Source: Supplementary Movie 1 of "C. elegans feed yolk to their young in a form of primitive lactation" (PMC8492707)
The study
The authors work on adult C. elegans hermaphrodites, which run out of their own sperm at about day 4 of adulthood but go on making yolk. They ask what becomes of this late yolk and whether insulin/IGF-1 signalling affects it.

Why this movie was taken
It is part of the basic description of yolk in older mothers. It shows one live adult, by the methods a day 4 hermaphrodite of strain RT130 (pwIs23 [vit-2::GFP]), otherwise not mutant or treated. Green is VIT-2::GFP, a tagged yolk protein (vitellogenin), which originates from the intestine; grey is Nomarski (transmitted light), superimposed. The worm lies on agar without bacteria, under a coverslip, in a suspension of 0.1 µm non-fluorescent beads that impedes its movement. Single panel, 200x magnification, scale bar 50 µm. Filming began only once the vulval muscles were seen to move. The frame interval is not given and no clock is printed. The caption gives no details, so age and strain are taken from the text.

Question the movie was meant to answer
Where is the tagged yolk protein, and does its distribution change during the recording?

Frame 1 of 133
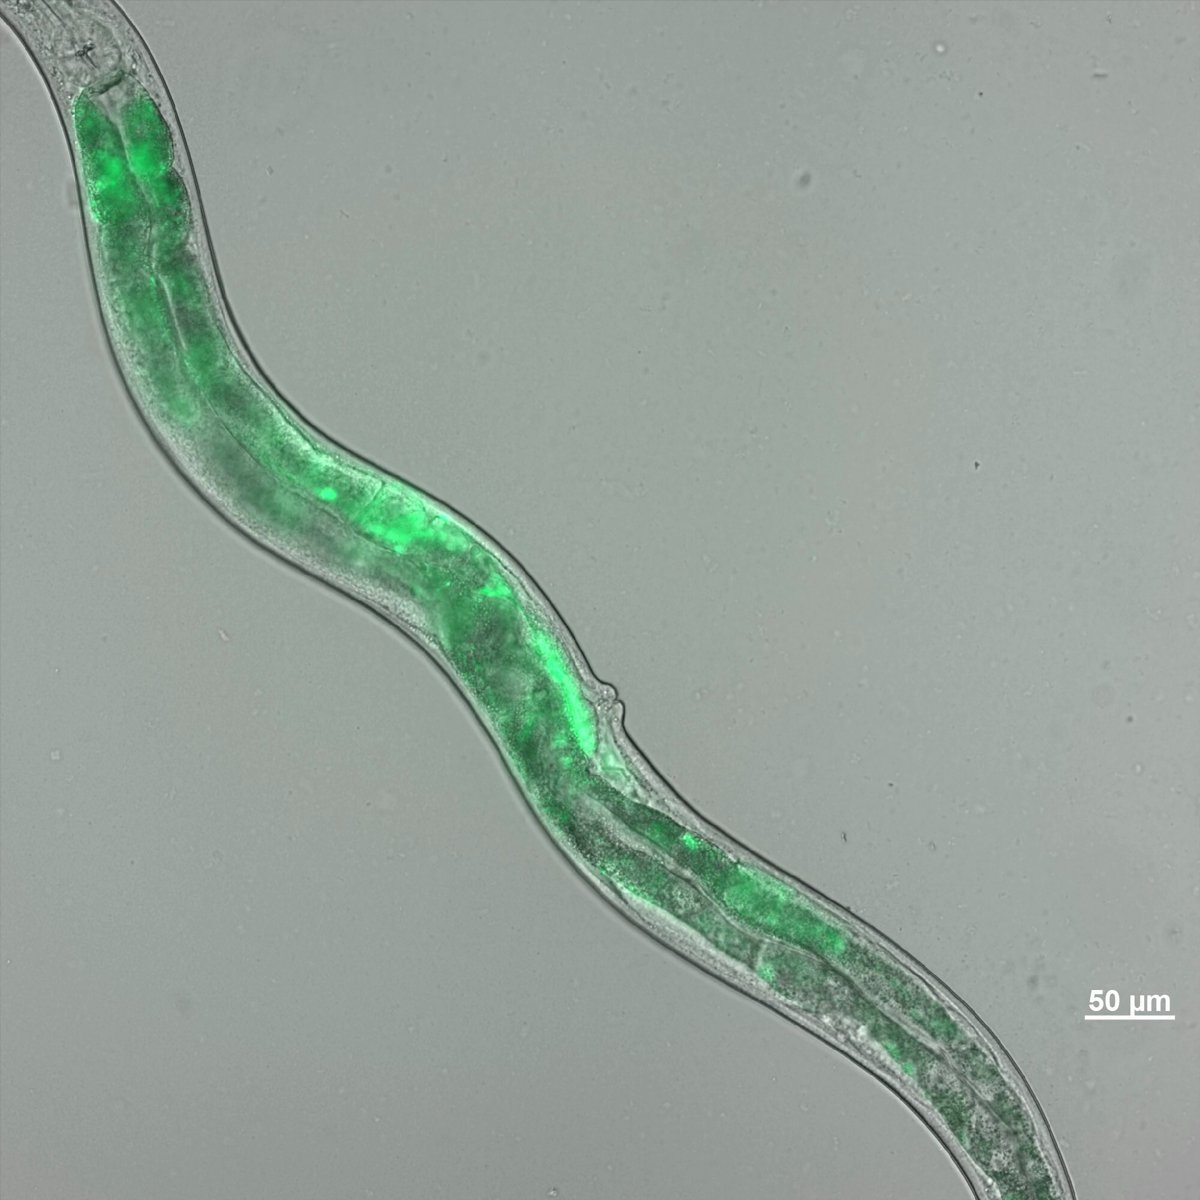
This worm's yolk system links three compartments. In C. elegans, intestinal cells make vitellogenins and secrete them into the pseudocoelom, the fluid-filled body cavity, and oocytes take them up through the receptor RME-2. Fertilised eggs then pass through the uterus and out of the vulva, which vulval and uterine muscles open. By about day 4 a hermaphrodite has used up its own sperm, so yolk production outlasts its use in embryos. The movie asks where that late yolk sits and whether it moves while the vulval muscles are active.

At the start, VIT-2::GFP lies along most of the body behind the pharynx. It is strong in the first intestinal cells, which flank the narrow gut lumen, although gut autofluorescence may add to the dimmer, granular signal. Block-like, labelled compartments with visible boundaries in front of the vulva are probably oocytes that have taken up yolk. The granular, labelled blocks behind the vulva line both sides of the gut lumen, so they are intestinal cells, still a source of yolk. The most intense signal is an elongated pool just inside and anterior to the vulva. It could be in the uterus or in the adjoining body cavity, which this single view cannot separate. I see no clear row of shelled embryos, consistent with sperm depletion. The vulval lips protrude slightly, but no labelled yolk is visible outside, so the tagged protein is still retained.

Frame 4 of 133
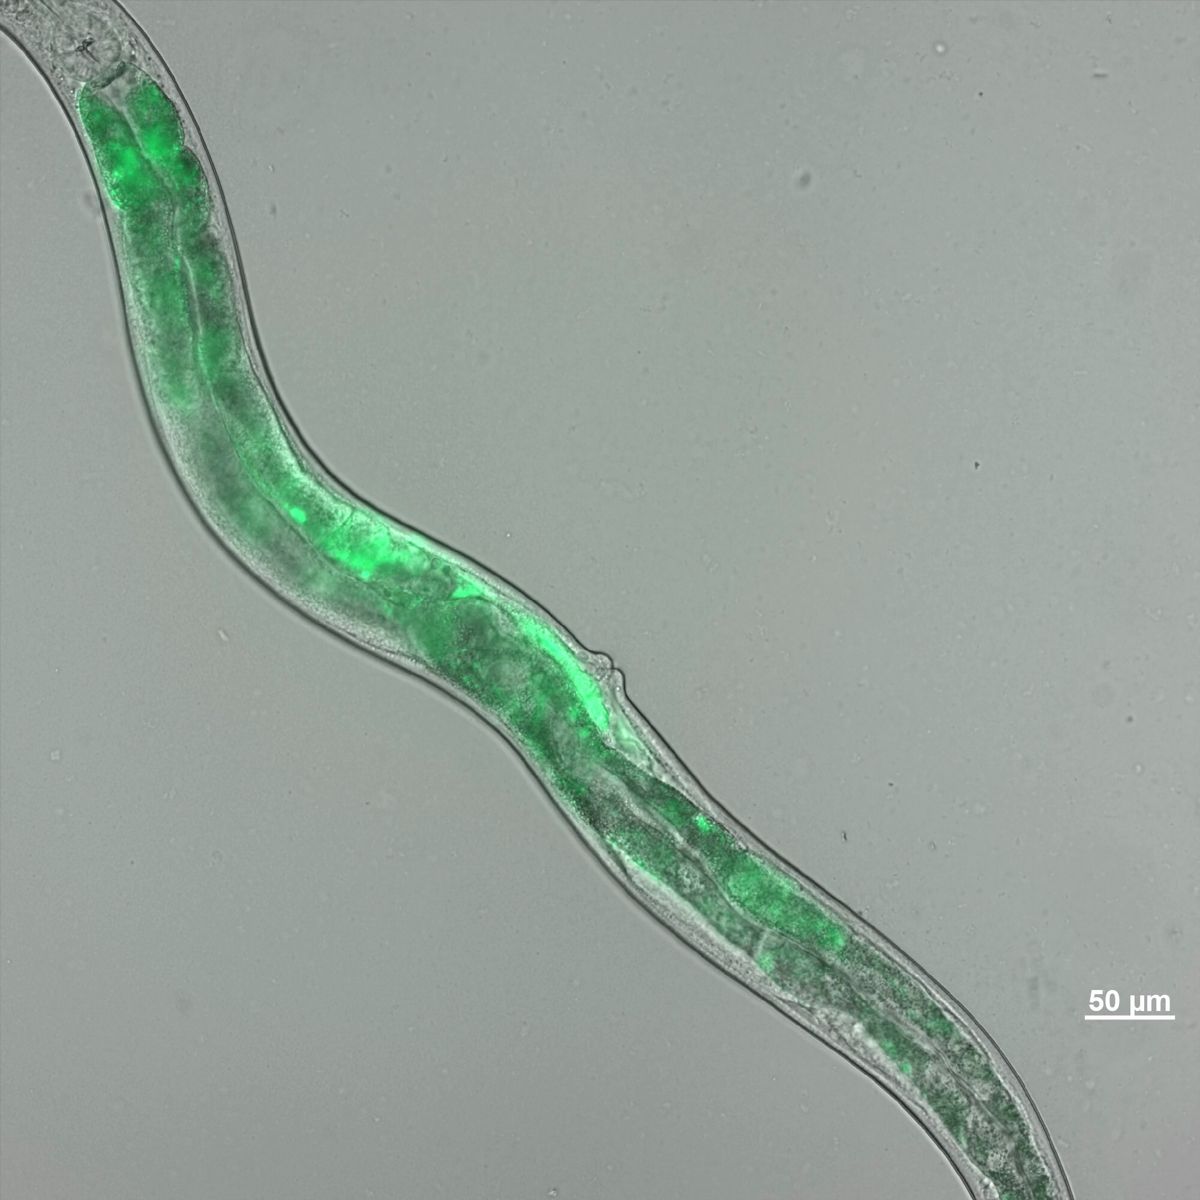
The worm is bending its body without expelling yolk. Body-wall muscles, probably contracting on one side and relaxing on the other, have shifted the front half and midbody, while the body toward the tail barely moves, as expected if the bead suspension hinders crawling but does not stop it.

The labelled structures travel with the tissue around them: the compact bright spot, the patch in front of the vulva and the elongated pool beside it keep their order and roughly their size. VIT-2::GFP is therefore being carried by the bend, not redistributed between compartments. The pool curves with the body, and the small patch just ahead of it now looks more wedge-shaped between neighbouring organs. That would suit soft or fluid yolk filling a gap, but a slight roll or change of focus could do the same, so uterus versus body cavity remains open.

The vulval lips stay closed, with no labelled material outside. Any vulval muscle activity here has not opened a visible path for yolk.

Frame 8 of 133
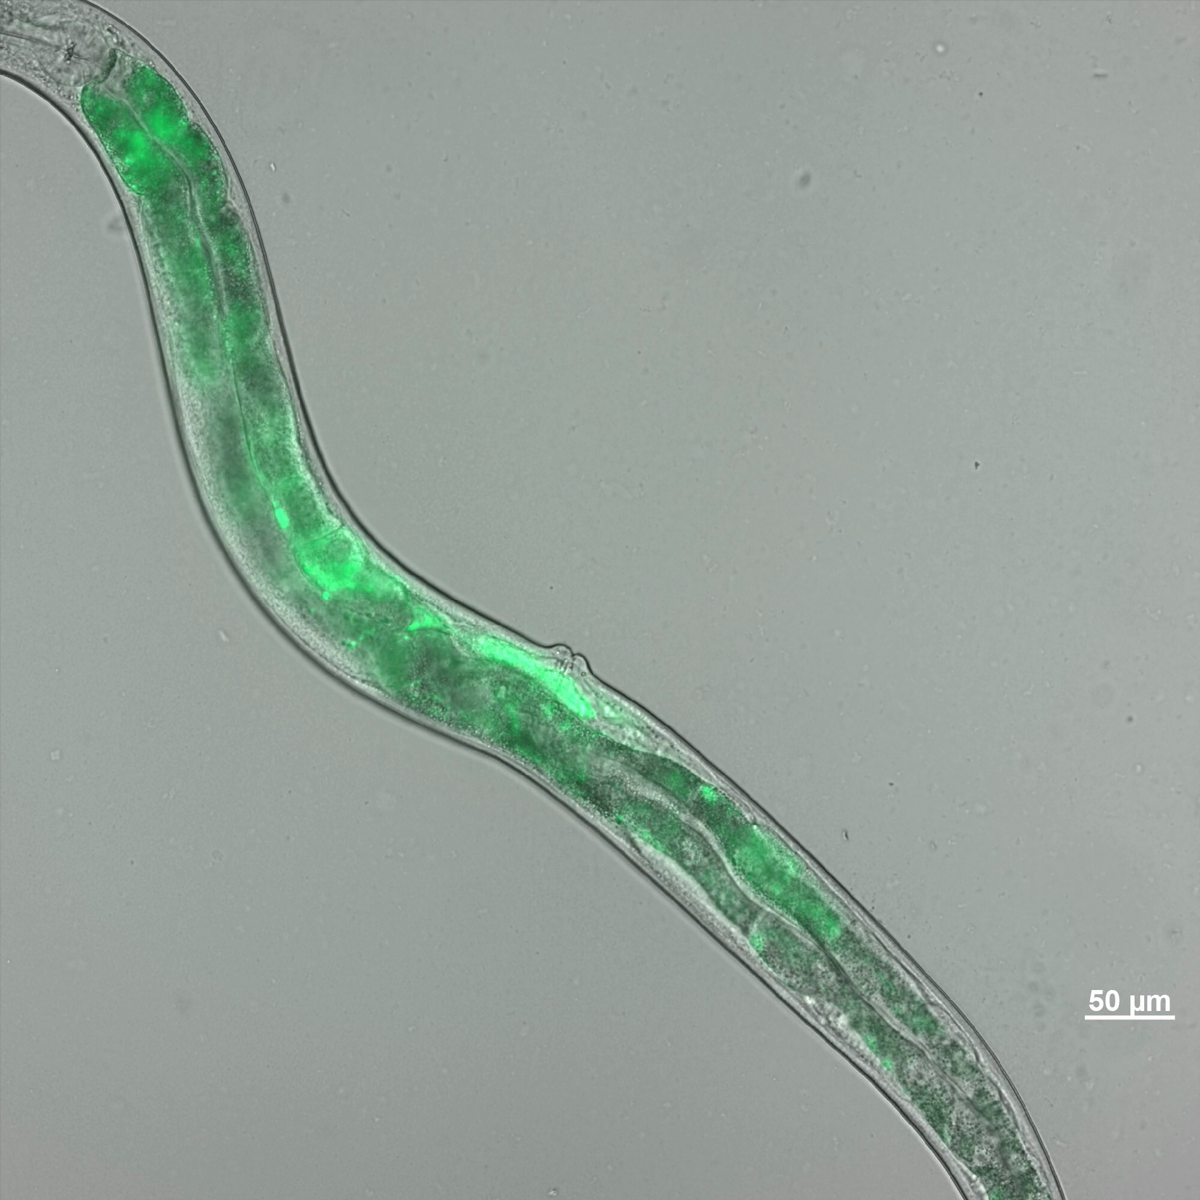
A body bend is passing back through the midbody and squeezing the yolk-bearing organs, but the worm is still not releasing yolk. The ventrally concave bend in front of the vulva deepens and moves closer to it, while the outward curve at the vulva flattens steadily. This is the head-to-tail direction expected of a forward crawling wave, probably with ventral body-wall muscles shortening here.

Within the bend, the compact VIT-2::GFP spot stretches into a short streak along the gut boundary, and the bright patch behind it shows a rounder outline with a strong rim and a small bright point at its edge. Such deformation suits fluid yolk squeezed between intestine and gonad, perhaps around an oocyte, though tissue rotating through focus could contribute. The wedge ahead of the vulva persists, which weakly supports yolk filling a gap.

The elongated pool straightens with the body and stays inside the vulva. The lips look more distinct in profile but remain closed, with no labelled yolk outside.

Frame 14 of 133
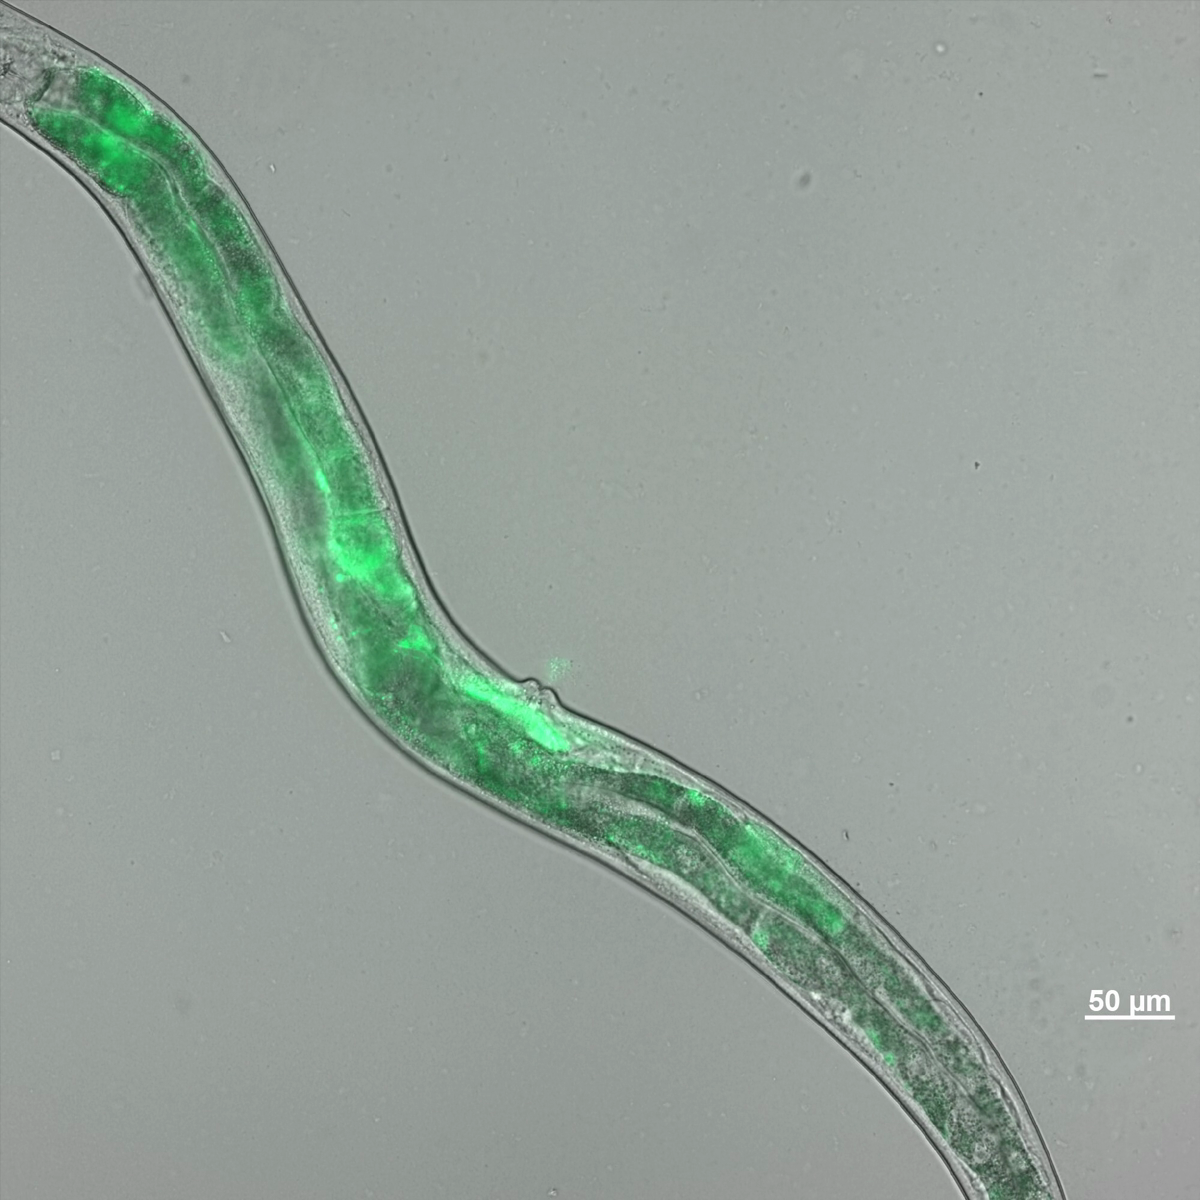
The worm has now released a little yolk through the vulva. No labelled material is outside at first; then, within one frame step, a faint granular puff appears at the lips. It becomes clearly VIT-2::GFP-positive and moves off as a loose, spreading cloud, with no egg visible in it. This suits soft or fluid yolk pushed out by a brief opening of the vulva, probably by the egg-laying muscles, although the opening itself is not resolved. The ventrally concave bend has meanwhile travelled back almost to the vulva, so body-wall contraction may have added pressure.

The elongated pool inside remains bright and only slightly changed in outline, so most of it stays in the worm. Exit through the vulva favours the uterus over the body cavity as the pool's location, though no stream joining pool and cloud is visible. The compact spot by the gut stretches thinner while the patch behind it persists, suggesting deformation by the bend rather than emptying.

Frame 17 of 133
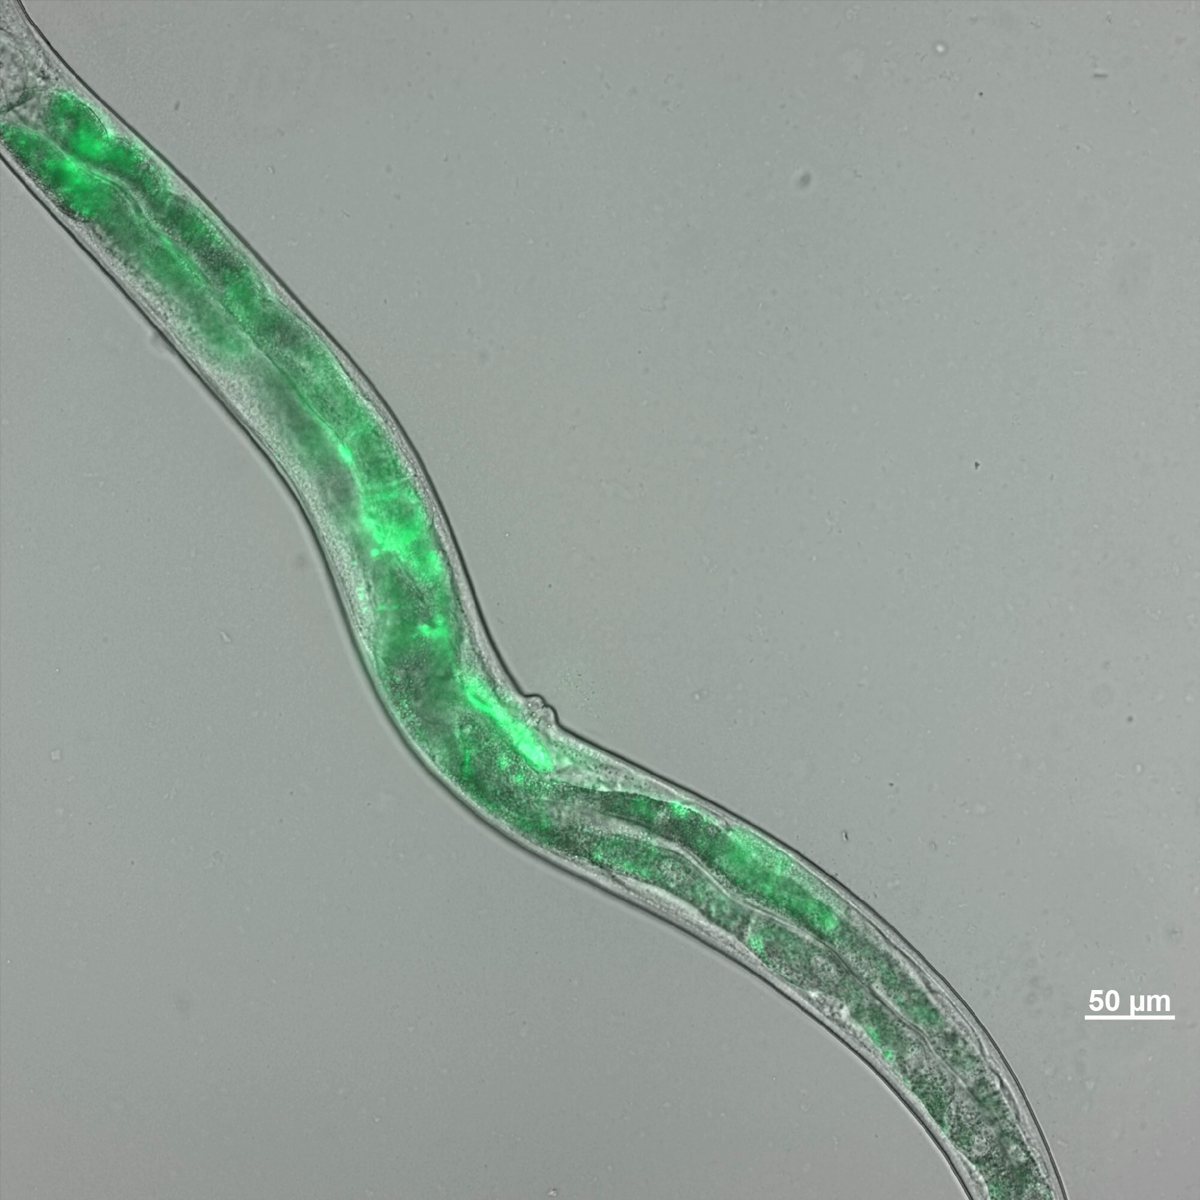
The worm's brief yolk release has ended, and the expelled material is dispersing. The VIT-2::GFP cloud outside the vulva fades over successive frames until only scattered faint specks remain, with no new material emerging. This suits fluid or finely particulate yolk thinning into the surrounding medium, though some may have drifted out of focus. The vulval lips now look pressed together, so the passage has probably closed as the egg-laying muscles relaxed.

The pool inside stays bright and about as long as before, so this was a small, partial discharge. A darker cleft now divides its front end, perhaps a fold of the uterine wall pressing into soft yolk, or a slight roll.

The ventral bend has now reached the vulva, and the ventral side ahead of it is lengthening again, probably as body-wall muscles relax there. The streak by the gut shortens back to a compact spot, which strengthens the reading of reversible deformation by the bend. The wedge ahead of the vulva changes shape but stays separate from the pool, so no refilling is visible.

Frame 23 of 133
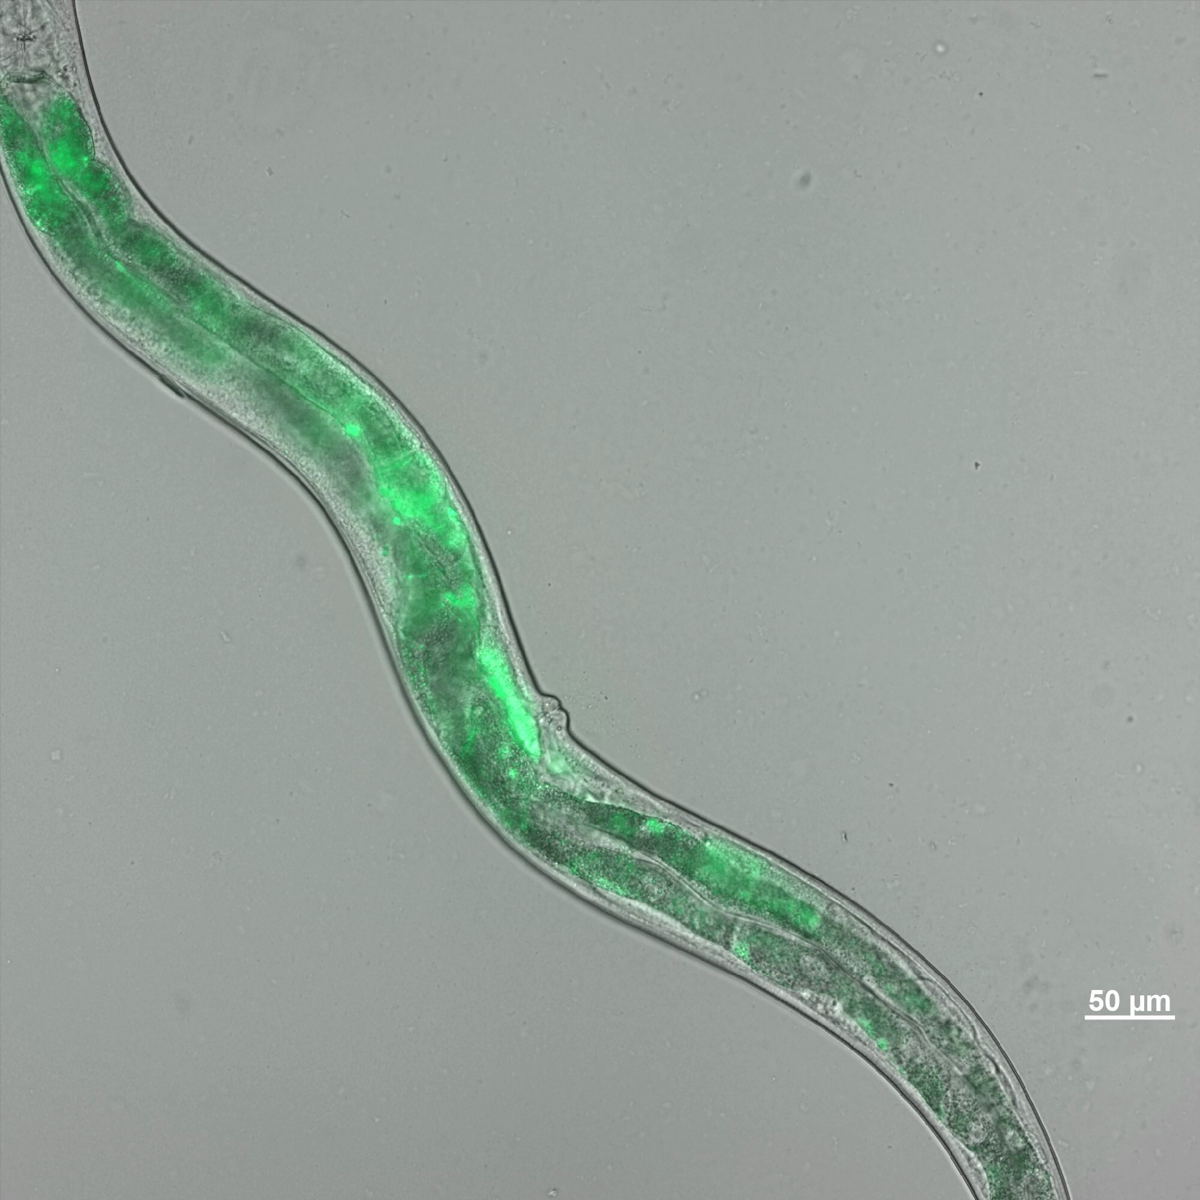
The worm is retaining its remaining yolk while body-wall muscles start another bend. A ventral concavity forms just behind the pharynx, and the region ahead of the midbody bulges ventrally. This happens mostly early in the interval and then slows. The sharp bend at the vulva opens out, which probably eases any pressure on the uterus. The vulval lips stay closed and no new VIT-2::GFP appears outside, supporting a brief, self-limited discharge.

The internal pool stays bright, but its front cleft disappears, leaving a continuous wedge that tapers toward the vulva. This reversibility suits soft yolk reshaped by surrounding tissue rather than a permanent division, though a slight roll remains possible.

The spot by the gut becomes round and holds that shape. Fine folds come into view between the bright anterior patch and the small wedge, perhaps the pleated spermatheca or neighbouring gonad sheath tilting into focus. No yolk visibly passes through them, so this shows deformation, not transport.

